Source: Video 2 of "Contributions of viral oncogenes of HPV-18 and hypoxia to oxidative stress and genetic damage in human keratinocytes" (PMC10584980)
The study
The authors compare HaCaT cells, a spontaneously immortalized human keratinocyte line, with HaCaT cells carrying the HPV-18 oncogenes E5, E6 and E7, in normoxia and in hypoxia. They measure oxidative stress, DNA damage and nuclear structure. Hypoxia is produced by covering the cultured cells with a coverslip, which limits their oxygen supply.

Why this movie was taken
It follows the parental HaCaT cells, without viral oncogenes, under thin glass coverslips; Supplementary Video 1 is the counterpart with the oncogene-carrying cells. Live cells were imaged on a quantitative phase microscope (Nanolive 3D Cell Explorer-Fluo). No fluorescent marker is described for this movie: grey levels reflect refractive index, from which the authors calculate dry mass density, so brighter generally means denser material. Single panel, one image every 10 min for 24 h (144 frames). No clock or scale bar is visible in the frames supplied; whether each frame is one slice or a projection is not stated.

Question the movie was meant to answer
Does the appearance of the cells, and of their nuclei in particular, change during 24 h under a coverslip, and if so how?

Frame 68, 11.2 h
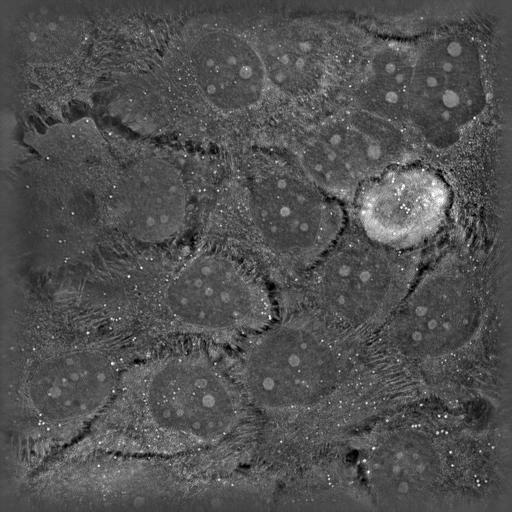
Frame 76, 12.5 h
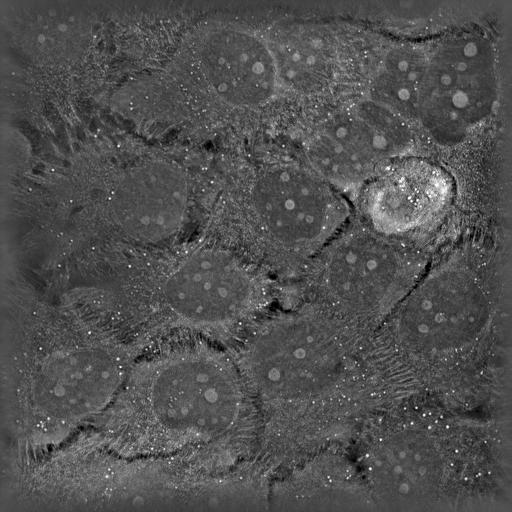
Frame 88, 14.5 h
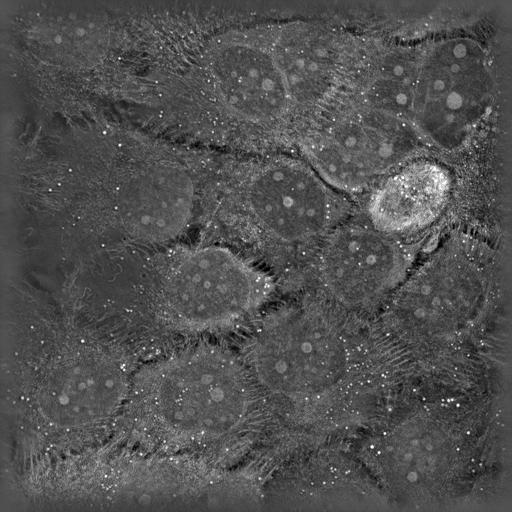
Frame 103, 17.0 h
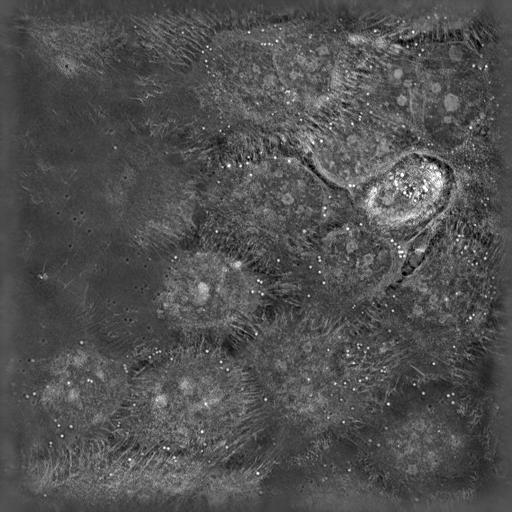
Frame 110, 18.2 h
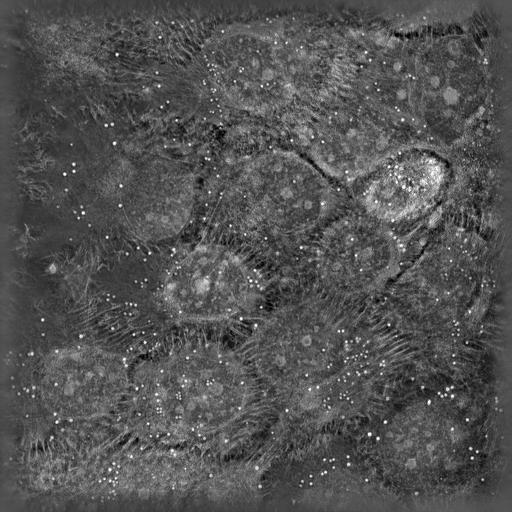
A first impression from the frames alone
Nuclei lose their density contrast with the cytoplasm as all movement stops. Seen: for about 14 h interphase nuclei are smooth and clearly less dense than the cytoplasm. Between about 14.5 and 16.5 h they become mottled and merge in density with their surroundings, while droplets, cytoplasmic grain and nuclei stop moving. The change survives the refocus at 17.2 h. Known: ATP loss stops motors and can compact chromatin. Inference: the low density of a nucleus depends on a colloid-osmotic and transport balance across its envelope, so lost contrast could mean that balance failed, or that the cytoplasm diluted, and not only that chromatin condensed. A threshold-like joint switch after 14 h of fairly normal activity suggests an exhausted reserve (oxygen, glucose or pH buffering), not gradual damage.

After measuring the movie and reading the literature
Covered skin cells' nuclei brighten almost together
After about 15 hours under a coverslip, all 12 nuclei tracked in one field of skin cells brightened and became grainier, with midpoints within 40 minutes of each other, while movement inside the cells largely stopped; the cause was not tested.

First, what could not be tested: no z-stack, calibrated index, uncovered time-lapse, or ATP, pH, import, chromatin or viability reporter is available. The cause is therefore inferred, and the timing rests on one field.

What is seen is solid within that field. For its first half-day under glass the HaCaT sheet is active, and 10 of 12 tracked nuclei are darker than the cytoplasm beside them. Then 12 of 12 brighten by 10.2 grey levels on average, while the surrounding ring changes by +1.5 to +2.4, not significantly. All twelve midpoints fall within 40 minutes near 14.9 h, though each rise takes a median of 1.7 h. Nuclear grain rises in 12 of 12. The fraction of bright spots staying put goes from 0.25 to 0.71, later 0.92.

The first reader's wording needs narrowing. Of the ten initially darker nuclei, six end brighter than their ring, two are less dark, and two (N4, N11) do not lose contrast because their surroundings rose as much or more. Two nuclei were brighter from the start. Mottling keeps growing afterwards, cytoplasmic grain also rises, and bright spots had been accumulating for hours. Whether density or arrest comes first is unresolved.

Blur lowers ring brightness but does not raise nuclear brightness, and sharp frames alone give the same 12 of 12. A shift in focal plane or cell height remains possible.

The other covered movie, with oncogene cells, repeats the brightening in 8 of 8 nuclei but speaks against a shared switch: midpoints scatter from frame 63 to 120, and all eight nuclei were already brighter than their rings. This lowers the threshold reading.

The source paper already shows the endpoint in Fig 4A-E and Fig 5: denser, more heterogeneous nuclei and more foci after 24 h; Figs 1-3 are other endpoints. Left as new are the timing, the cytoplasm comparison and the concurrent motion loss. Chromatin compaction in ischaemia or ATP loss is established (PMC4635527, PMC3694102), although one holotomography study found hypoxia lowering nuclear index.

Best inference: energy or pH failure that coarsens chromatin, with nuclear densification by water loss or mass influx, and motors stopping (about 0.55). Cytoplasmic dilution is unlikely as the main cause; failed osmotic or import balance is possible. 'Exhausted reserve' is speculation. Z-stacks with ATP, pH and import reporters, coverslip removal, and an uncovered control would decide.

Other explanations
All untested in this movie.
Nuclear water loss/shrinkage (0.5, overlaps the best explanation): paper reports higher density, unchanged dry mass in parental cells and a non-significant fall in volume; scale fit inconclusive.
Failed import/colloid-osmotic balance (0.25 as contributor): PMC12356907 supports the principle and the direction fits; no reporter.
Cytoplasmic dilution as main cause (0.08): ring mean does not fall; for it, N13 ring -6.4 and dimming beyond the rings.
Focal-plane or cell-height change (0.25 as contributor): for it, streaky texture around cells after frame 88, alternating defocus, and whole-field changes could be synchronous for this reason; against it, sharp-frame result 12 of 12, nucleoli still in focus, blur does not brighten nuclei. Only z-stacks would exclude it.
Display scaling (0.03): border stable.
Cells dying or dead by the end (0.3): fits arrest; no viability dye.
Light damage or medium exhaustion rather than low oxygen (0.2): no uncovered time-lapse.

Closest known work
Nearest: PMC10584980 itself (opened): same movies; reports endpoint densification and heterogeneity. Left as new: timing (12 of 12 midpoints within 40 min), the ring comparison, and concurrent motion loss, in one field.
Nearest independent: PMC4635527 (opened passages): oxygen + nutrient deprivation compacts chromatin with ATP loss, nuclear volume not significantly changed; fluorescence, HL-1, 1 h; no density or motion time course in the passages read.
PMC3694102 (opened passages): reversible compaction on ATP depletion in HeLa; drugs, not coverslip.
PMC12356907 (opened passages): nuclei normally less dense (ratio 0.8), inverted in senescence by cytoplasmic dilution; here mainly a nuclear rise.
PMC9755289 (opened passages): coverslip model's hypoxia and acidification.
PMC9688862 (opened passages): hypoxia LOWERED nuclear and cytoplasmic index in colon cells; opposite sign.
PMC4850707 (abstract only): acidification solidifies cytoplasm; analogous arrest.

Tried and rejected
Whole-field unregistered correlation: confounded by jumps at frames 110 and 128; replaced. Per-nucleus motion sigmoids (median 96.7) suggested density leads arrest by about 1 h; not kept, because raw correlation depends on texture and the ratio test gives 90.3 +/- 3.4. Scale fit could not resolve shrinkage. My earlier wording that contrast 'inverts in most' nuclei was wrong: 6 of 12 invert. Display scaling and defocus rejected as sole causes. Searches for a direct density time-course precedent found none, a limited search of open papers.

